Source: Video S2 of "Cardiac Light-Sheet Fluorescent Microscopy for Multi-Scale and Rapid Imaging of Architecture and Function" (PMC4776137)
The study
The authors build a tunable light-sheet microscope for hearts of different sizes, from living zebrafish embryos to cleared adult zebrafish and newborn mouse hearts, and combine it with image processing to study heart structure and motion.

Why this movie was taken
It is part of the work on heart motion in living embryos, and shows the cardiac cycle before temporal interpolation; a companion movie shows it after. The embryos are Tg(cmlc2:gfp), anaesthetised and held in low-melt agarose; GFP (green) marks heart muscle cells. The view is a single panel. The methods describe a thin light-sheet plane recorded at about 100 frames per second, 300 frames per depth. The exact age (the related measurements are at 100 hours post fertilization) and the real time per movie frame are not stated for this file; there is no printed clock, and many frames are repeats. Scale bar 50 µm.

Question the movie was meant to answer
How does the heart muscle wall move and change shape over time in this view, and how smoothly is that motion captured without interpolation?

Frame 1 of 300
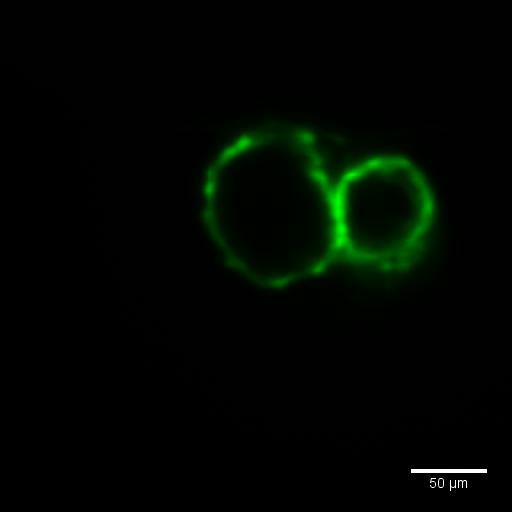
This is the two-chambered heart of a living zebrafish embryo, cut optically so that each chamber appears as a ring of cmlc2:GFP-expressing muscle cells around a lumen. The blood, endocardium and valves carry no label, so the lumens look empty. The larger, thin-walled ring is probably the atrium and the smaller, thicker-walled one the ventricle, which works against higher pressure. Their walls meet in a bright seam where two muscle layers abut; no open passage crosses it, so the atrioventricular canal probably lies outside this plane.

In zebrafish embryos generally, pacemaker cells at the venous inflow start each beat. Excitation sweeps the atrium, is delayed at the canal (seen from 36 hours post fertilization, PMC8558220), then spreads through the ventricle, so the atrium empties into the ventricle before the ventricle ejects. The movie probes how these walls move through that cycle, and how coarse the motion looks without interpolation.

Here the atrial ring is roughly 85 by 100 µm, and its wall is bright, thick in places and beaded, as expected of shortened muscle cells. The ventricle is about 70 by 77 µm across its outer border, with a rounded, wide-open lumen. This fits an atrium in contraction and a ventricle that is filling, though one frame cannot show the direction of motion, and a slice need not cross either chamber at its widest point.

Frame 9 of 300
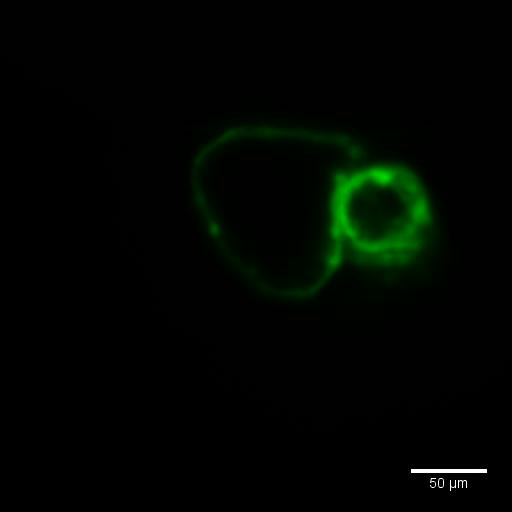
The atrium ends its contraction and refills while the ventricle finishes filling and then contracts, so the chambers move in opposite phase. The ventricular lumen first widens slightly, from about 53 to 58 µm, then shrinks to about 38 µm, most of it late in the interval. From its fullest, the lumen loses over half its sliced area while the whole outline loses about a third, so the wall moves inward faster on its inner face than its outer one. This is expected of nearly incompressible cardiomyocytes: as sarcomeres shorten them around the circumference, they bulge radially, narrowing the lumen and probably ejecting blood toward the unseen outflow.

The atrium enlarges to about 110 µm across, and its wall becomes smooth, thin and dim, the upper wall first, then the far and lower walls, as if relaxation spreads in that order. GFP cannot be lost this fast; the relaxing cells are probably stretched, leaving less fluorescent cytoplasm in the sheet, though a shift of plane may contribute. A gap now separates its upper wall from the seam, either an opening or muscle outside the plane.

The atrial expansion advances a little in every frame rather than jumping, so this phase is followed well.

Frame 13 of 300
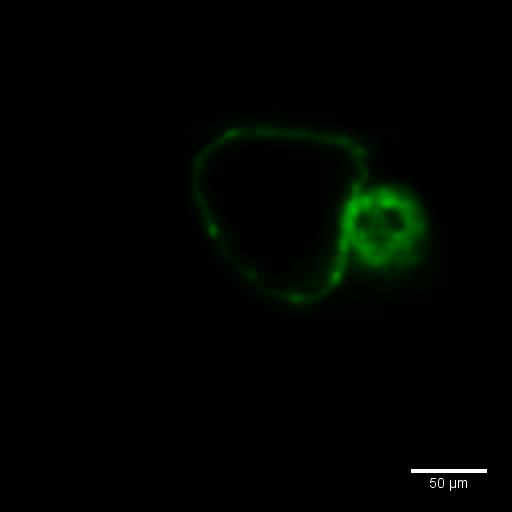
The ventricle continues through systole, and its whole ring now draws inward instead of only thickening. Its outer diameter falls from about 65 to 54 µm, while the lumen shrinks to an irregular space about 33 by 21 µm, which fits continued ejection toward an outflow outside this plane. A hazy cmlc2:GFP signal enters the lumen, probably from infolding muscle, early trabeculae, or the chamber's floor or roof moving into the light sheet.

The contraction is lopsided: the upper wall travels about 13 µm and the lower wall hardly moves, so the ventricle also shifts or twists. The seam follows the shrinking ventricle by several micrometres while the far atrial wall stays put, so the atrium gains room on its ventricular side, which may help draw in venous blood.

The atrial wall now curves down to meet the seam, closing the earlier gap, so that gap was probably muscle outside the plane. The ventricle's upper wall advances in steps of about 3–4 µm that shrink toward the end, so this contraction is well sampled.

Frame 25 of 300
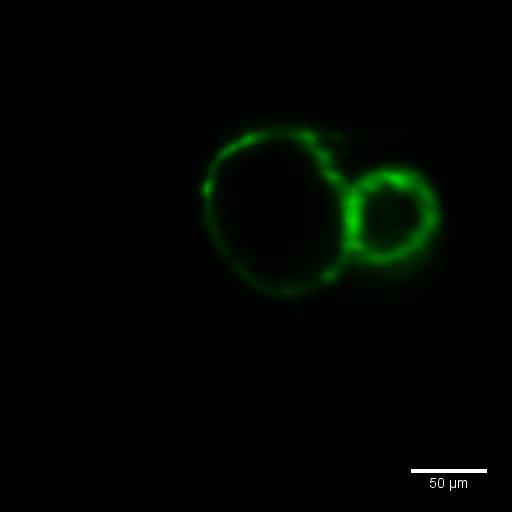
The ventricle reaches the end of systole, recoils slightly, then fills rapidly as the atrium contracts. Its ring is smallest around frames 17–18, while the seam drifts about 12 µm toward it. The ring then lengthens from about 49 to 54 µm, its sliced area growing about 9% while the atrium is still enlarging; this probably reflects falling muscle tension, though part is a change of shape. Next the atrium's upper corner near the seam draws in, and over the last two frames the ventricle opens to about 63 µm across, its lumen widens to about 40 µm, and the atrium narrows to about 95 µm. This timing fits atrial contraction driving most filling, though no blood is visible.

The atrial shortening is uneven: its upper wall thickens and becomes beaded, while its lower wall stays thin, perhaps because contraction spreads across the chamber. The seam springs back about 10 µm as the ventricle fills. The luminal haze clears, favouring reversible infolding or motion through the sheet. Since the ventricular wall thins yet brightens, plane shifts probably also affect intensity. Without interpolation, the slow end-systole is well followed, whereas at the onset of atrial contraction the seam moves up to 8 µm between frames.

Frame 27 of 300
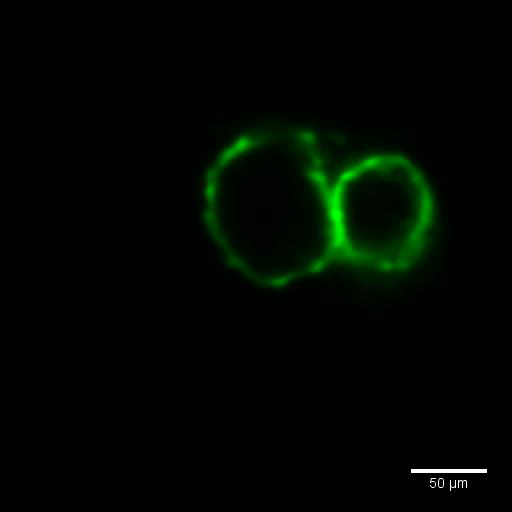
Atrial systole continues and the ventricle keeps filling. The seam moves about 12 µm toward the atrium, 7 µm in the first step and under 5 in the second, while the far atrial wall hardly shifts, so the atrium shortens mainly from its ventricular side, from roughly 98 to 85 µm across, and is slowing. This piston-like motion probably reflects both atrial shortening and the expanding ventricle pressing on it.

The lower atrial wall, thin and dim before, rises several micrometres and becomes brighter and beaded. The beads may be cardiomyocytes bulging as they shorten, which would fit contraction having spread from the upper wall.

The ventricular lumen widens from about 39 to 48 µm and lengthens from about 40 to 55 µm as its wall thins, as expected of relaxed muscle stretched by incoming blood. Its lower border drops mostly in the second step, where faint muscle signal lay beforehand, so out-of-plane wall entering the sheet may exaggerate the filling.

This part of atrial contraction is still sampled in large steps, though they shrink as it ends.

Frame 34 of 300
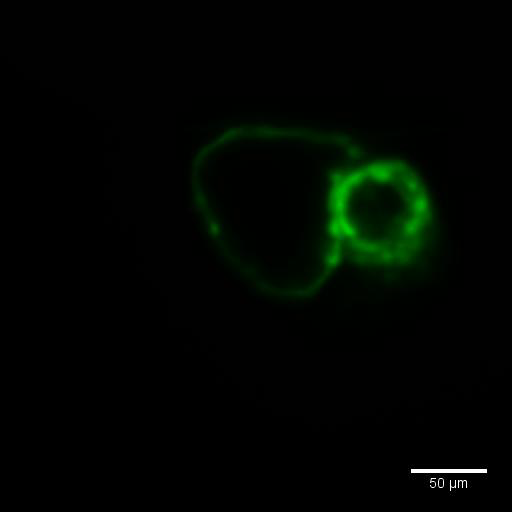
The heart passes from atrial to ventricular systole, with atrial relaxation starting first. The upper atrial wall smooths and dims while the lower wall is still beaded, then relaxation reaches the far and lower walls. This is the order in which they contracted, which fits each region relaxing in turn after an excitation wave. The atrium then widens from about 85 to 110 µm at its upper corner, bulging over the ventricle.

The ventricle meanwhile lengthens slightly to its fullest, holds briefly, then contracts at an increasing pace. Its lumen shrinks from about 52 by 62 µm to 42 by 40 µm and its wall thickens inward while the outer border moves less, as in the previous beat. The lag is consistent with known conduction delay at the canal.

The gap between seam and upper atrial wall reopens at this same phase, so it recurs with the beat, though muscle leaving the plane remains possible. Atrial expansion is graded, adding a similar area in each frame, so relaxation is sampled evenly.

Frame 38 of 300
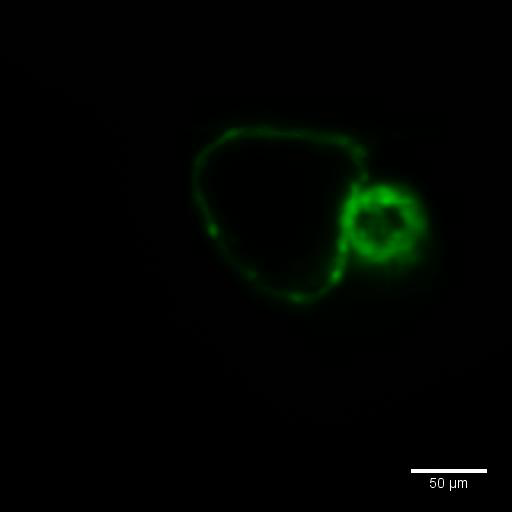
The ventricle drives on through systole, repeating the sequence of the previous beat: inward thickening first, then shrinkage of the whole ring. Its lumen narrows from about 42 by 41 to 31 by 25 µm and becomes irregular, while its outer height falls from about 69 to 51 µm. The upper wall again does nearly all the travelling, about 17 µm, so the lopsided contraction is reproducible and probably reflects tethering or twisting.

Hazy cmlc2:GFP signal returns to the lumen and the upper atrial wall again reaches the seam, so both are locked to the beat, through infolding or muscle crossing the sheet.

The contracting ventricle draws the seam away from the far atrial wall, and a bright spot on it descends about 10 µm. This further enlarges the atrium, probably aiding its filling.

Bright beads appear on the lower atrial wall although the chamber is distended, so my earlier reading of beads as shortening cells is not secure.

The upper wall advances in fairly even steps that slow at the end, so this phase is well sampled.

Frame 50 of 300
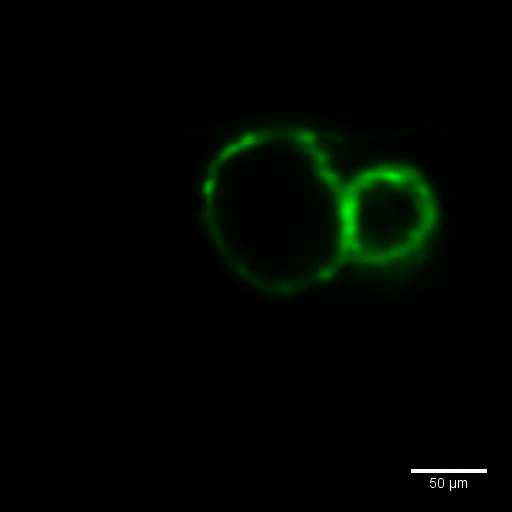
The ventricle reaches end-systole, begins to relax before the atrium visibly shortens, then fills rapidly as atrial contraction starts. Its ring first narrows to about 48 µm, then lengthens from about 47 to 54 µm while the atrium remains distended. This early recoil enlarges its sliced area by only about 12%, and probably reflects falling muscle tension with some passive filling; most of the filling still comes with atrial contraction.

The seam drifts about 12 µm toward the ventricle, then springs back about the same distance. The atrium's upper corner next to it draws in first. Over the last three frames the atrium narrows from about 112 to 94 µm and the ventricle widens to about 65 µm, its lumen opening to about 44 by 47 µm and losing its haze. The upper and far atrial walls thicken and brighten while the lower wall stays dim, repeating the earlier order, and the far wall moves inward by about 7 µm.

This state recurs about 25 movie frames after its last appearance, consistent with a regular beat. Slow relaxation is again sampled finely, while at the onset of atrial contraction the seam moves 5–8 µm per frame.

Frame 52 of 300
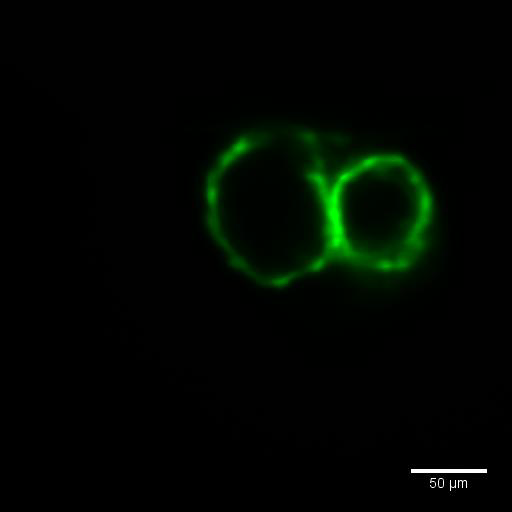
Atrial systole continues to fill the ventricle, repeating the previous beat. The seam moves about 9 µm toward the atrium in two similar steps while the far atrial wall moves in only 2–3 µm, and the atrium narrows from about 93 to 81 µm. The ventricle's opposite wall follows by about 4 µm, so the whole ventricle is displaced as well as expanding. This suggests that the shortening atrium pulls on it, and refines my earlier idea of the ventricle mainly pressing on the atrium.

The ventricular lumen widens from about 43 to 50 µm and lengthens from 44 to 58 µm. Its lower wall briefly appears as two layers, then the inner one fades and the outer, beaded one brightens. Muscle is probably crossing the sheet, so part of that lengthening is not true stretch.

The lower atrial wall rises and brightens as before. Near the seam, a short muscle spur now projects into the atrium as the wall above it dims, perhaps a fold or the canal's edge entering the plane.

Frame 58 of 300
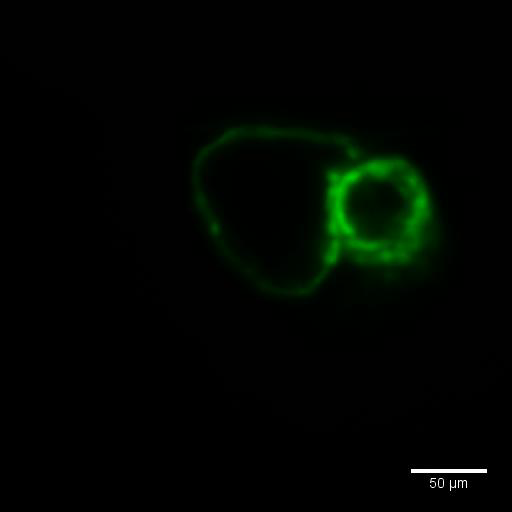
The heart hands over from atrial to ventricular systole, again with the atrium relaxing first. The upper atrial wall smooths and flattens while the lower wall is still beaded. The lower and far walls then thin, and the far wall moves out about 9 µm before halting, probably as relaxed muscle is stretched by venous return.

The ventricle rounds up to its fullest, then contracts over the last few steps. Its lumen shrinks from about 48 by 60 to 41 by 44 µm while the outer border moves only a few micrometres. The lower wall thickens into two layers, perhaps compact muscle with early trabeculae inside, or one curved wall cut obliquely.

The seam resolves into atrial and ventricular layers. The spur I took for a fold is the free upper end of the atrial layer, and the gap above it reopens each beat. It may lie near the canal, but ventricular muscle behind it is unbroken. This handover is sampled in graded steps.

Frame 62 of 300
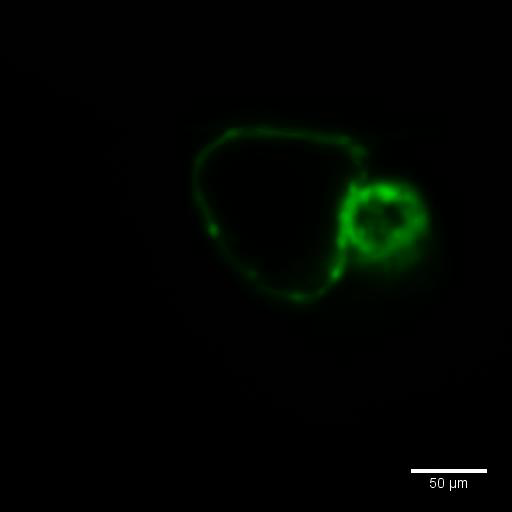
The ventricle is in mid-to-late systole for the third time in the movie, emptying while the relaxed atrium stays full. Its lumen narrows from about 43 by 42 to 34 by 28 µm. The upper wall travels about 16 µm in shrinking steps, roughly 5, 4, 4 and 3 µm, as expected when shortening muscle nears its limit, so this phase is well sampled.

The lower wall's inner layer moves outward about 5 µm as the outer layer fades into haze. Contraction alone would pull it inward, so the whole ventricle is probably shifting or tilting, with the lower wall sliding through the sheet. This favours one obliquely cut wall over my trabecular reading, though it does not exclude trabeculae. Luminal haze again appears from the lower side.

The seam is drawn about 6 µm away from the still far atrial wall, and its bright lower spot drops about 11 µm, enlarging the atrium. Beads again dot the distended lower atrial wall, perhaps thicker cell bodies between stretched regions.

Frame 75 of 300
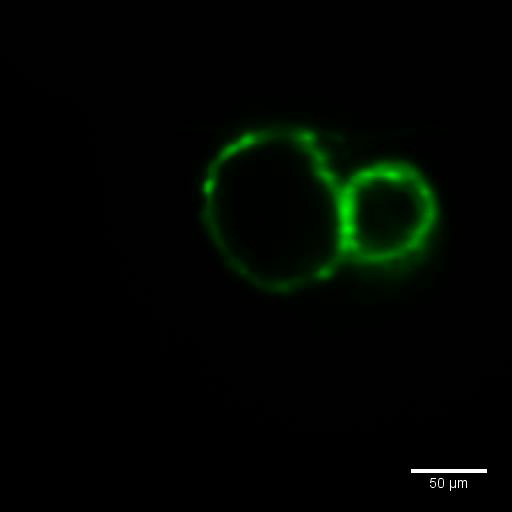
The ventricle finishes systole, begins to recoil, then fills rapidly as the atrium contracts. Its ring narrows to about 46 µm, then lengthens from about 50 to 54 µm before the atrium clearly shortens. The early recoil therefore recurs, probably from falling muscle tension, but it adds only a few per cent to the sliced area, so it contributes little filling by itself.

The atrium's upper corner beside the seam draws in next. Over the last three frames the atrium narrows from about 110 to 93 µm, its upper wall thickening and brightening while the lower wall stays thin. The ventricle meanwhile widens from about 49 to 64 µm, and the seam springs back about 15 µm.

At the tightest point the luminal haze resolves into a muscle band separating two dark pockets. It shrinks to a central spot, then fades. A discrete band fits a trabecular ridge or infolding better than a smooth floor or roof entering the sheet, though a ridge carried through the plane remains possible.

The same state returns after another 25 movie frames, so the beat is regular. Rapid filling is the fastest phase, with the seam moving 6–9 µm per frame against about 1–4 µm during systole.

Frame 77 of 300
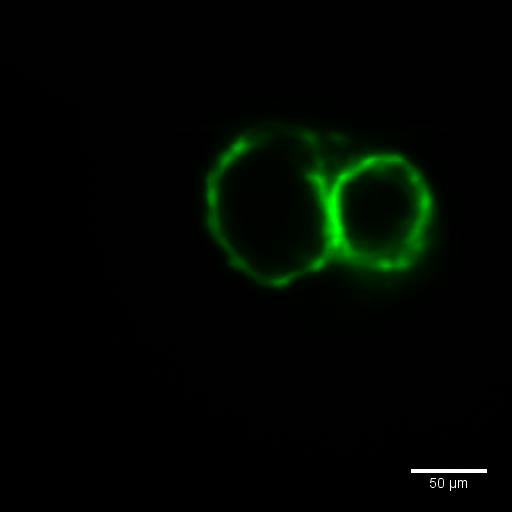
The atrium goes on contracting into a relaxing ventricle for the fourth time in this movie, counting the contraction already under way at the start, and the motion now slows. The seam moves toward the atrium about 5–6 µm, then only 3 µm, and the atrium narrows from about 92 to 80 µm. The ventricular lumen reaches about 51 by 60 µm. Its upper wall does most of its outward travel in the first step, the inner border moving farther than the outer, so the muscle thins as expected when incoming blood stretches it. The lower wall again doubles, then only the outer, beaded layer remains, so some apparent lengthening is still muscle crossing the sheet.

The upper atrial wall near the seam stays continuous at first, then fades, leaving the free-ended spur. Because it fades while the atrium is contracting, when muscle should thicken, movement out of the plane is likelier than stretching. The lower atrial wall rises and brightens as before.

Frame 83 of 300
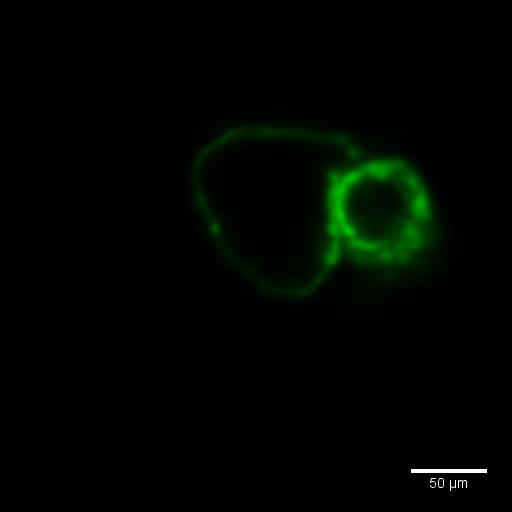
The atrium relaxes and refills, then the fully filled ventricle starts to contract, the fourth such handover and again sampled in graded steps. Atrial relaxation again runs from upper wall to far and lower walls, each becoming smooth and dim. The far wall moves out about 8 µm, mostly early, then slows, as expected if venous filling takes up the slack in relaxed muscle.

The ventricle is fullest two frames into the interval, then contracts at an increasing pace, its lumen shrinking from about 52 by 60 to 42 by 42 µm. Its upper border moves in about 8 µm, the seam side about 6 µm and the other sides less. The wall thickens unevenly: most on the lower and far sides, with lumpy inner contours, and least beside the atrium. This could be early trabeculae bunching, or oblique cutting. The thickening muscle also dims, so brightness is not a reliable readout of contraction here.

The atrial layer at the seam, with a short stretch below it, stays thick while the remaining atrial wall thins. Those cells are probably less stretched, perhaps because the ventricle supports them.

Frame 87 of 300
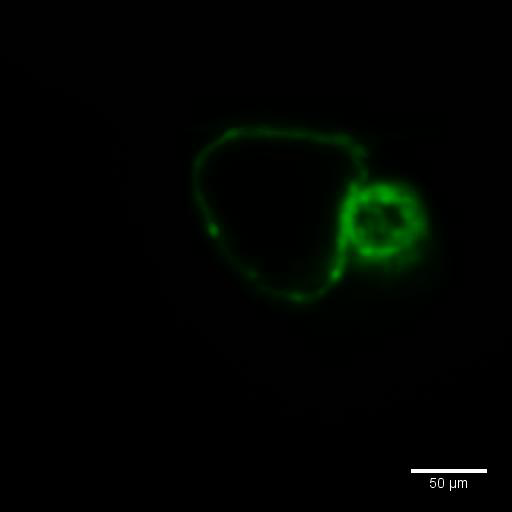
The ventricle ejects through the middle of systole for the fourth time in the movie, while the relaxed atrium keeps enlarging. Its lumen shrinks from about 41 to 31 µm across, and its upper wall travels about 15 µm in steps that shrink from about 5 to 3 µm. This is the same gentle slowing as in the previous beat, as expected while shortening muscle approaches its limit.

The inner layer of the lower wall moves about 4 µm outward, then stops while the outer haze fades, again pointing to tilt or shift. Luminal haze gathers last, beginning to separate two dark pockets. It therefore forms as the wall closes in, which fits infolding or crowded trabeculae, though muscle entering the plane is not excluded.

The thick atrial stretch below the seam thins and roughly doubles in free length as the ventricle withdraws and its bright spot descends about 11 µm. This supports the idea that the ventricle shielded those cells from stretch. Beads reappear on the distended lower atrial wall.

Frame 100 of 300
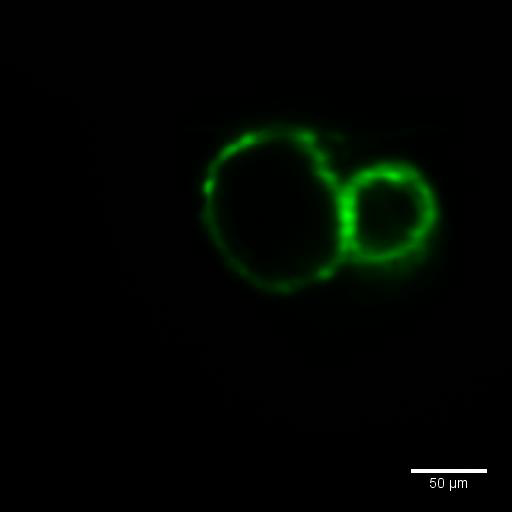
The ventricle completes systole, begins to recoil, then fills rapidly as the atrium contracts. Its ring narrows to about 46 µm, but its far wall ends up about 9 µm farther from the atrium while the seam follows by about 14 µm. Upper and lower walls also shift together by several micrometres, so the narrowing ventricle is being carried bodily along, probably by tethering or twisting.

Recoil lengthens the ring from about 52 to 56 µm, starting before the atrium's corner beside the seam is clearly drawn in. Over the last two to three frames the atrium shortens to about 95 µm, its upper and far walls thick and its lower wall thin, while the ventricle widens to about 64 µm and the seam springs back about 14 µm.

The luminal band shrinks to a central patch that travels with the ring before fading, favouring muscle attached to the ventricle. The ventricle loses about a third of its signal by end-systole, whereas the upper and far atrial walls lose only about 10–15%, so the dimming is not shared by the whole image; ventricular muscle is probably leaving or tilting through the sheet. The 25-frame recurrence continues, and rapid filling is again the fastest phase, with the seam moving 6–8 µm per frame.

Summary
This optical slice cuts the atrium and ventricle of a living zebrafish embryo into two rings of cmlc2:GFP-expressing cardiomyocytes. Known pacemaker activity and canal delay (PMC8558220) explain why the chambers contract in turn, although no label here shows voltage, calcium or blood. The notes follow the first four beats closely, to frame 100; the same cycle then repeats to frame 300, about twelve beats in all, every 25.2 movie frames and with nearly constant chamber sizes. Real time is not stated; if the frames ran at the camera's 100 per second the rate would be near 240 per minute, faster than the 120–150 given for zebrafish embryos elsewhere (PMC5679653), so it stays unsettled.

In late atrial systole (frames 1, 27, 52, 77) the atrium narrows to about 80–85 µm as the ventricle fills and its wall thins. The atrium then relaxes, upper wall before far and lower walls. The ventricle contracts (frames 9–13, 34–38, 58–62, 83–87): its wall first thickens inward, then the ring shrinks, its lumen narrowing from about 50 to 31–34 µm. The seam follows the ventricle, so the atrium enlarges to about 110 µm. After end-systole the ventricle recoils slightly, then fills rapidly as atrial contraction begins (frames 23–27, 48–52, 73–77, 98–102).

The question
The movie answers it largely. The walls move in opposite phase, thickening as they shorten, with uneven travel: over a whole systole the ventricle's upper wall moves about 30 µm while its lower wall hardly follows. Motion advances in every frame, with no repeated frames and no true jumps. Ventricular systole and atrial refilling are graded, the ventricle's upper wall usually moving 3–5 µm per frame, and end-systole is slow. Rapid filling is coarsest: the seam springs back about 26 µm over some seven frames, up to 8–9 µm in one, and the ventricle's sliced area grows up to about 700 µm² per frame against a loss of about 430 in systole. The interpolated companion spreads the same cycle over about 151 frames and roughly halves the largest seam step. Muscle crossing the sheet still confounds wall tracking.

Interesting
The ventricle's outline begins to enlarge before the atrium shortens (before frames 23, 48, 72 and 97, and in later beats). The gain is small, usually about 3–12% of its smallest sliced area, whereas atrial contraction more than doubles it. It could be elastic recoil, giving a little filling without atrial contraction. Confidence is moderate, because the ring also changes shape and the plane may shift. Faster volumetric imaging with labelled blood cells, with the atrium silenced optogenetically, would test it.

A muscle band divides the ventricular lumen near end-systole and fades during filling. It may be an early trabecular ridge or infolding; trabeculae start to form around 60 hours post fertilization (PMC5477525), and in the paper's blood-flow movie muscle ridges appear to project into the ventricular lumen. Confidence is low to moderate, because this heart's age is not stated and muscle could move through the sheet. Phase-matched three-dimensional imaging of membrane-labelled cardiomyocytes, including *erbb2* mutants that lack trabeculae, would help.

Ventricular systole draws the seam away from the far atrial wall, and atrial muscle against the ventricle stays thick until the ventricle withdraws (frames 83–87). The ventricle may aid atrial filling and shield neighbouring cells from stretch. The motion is secure, but its function is a guess. Mapping strain and venous inflow while briefly stopping ventricular contraction would test it.

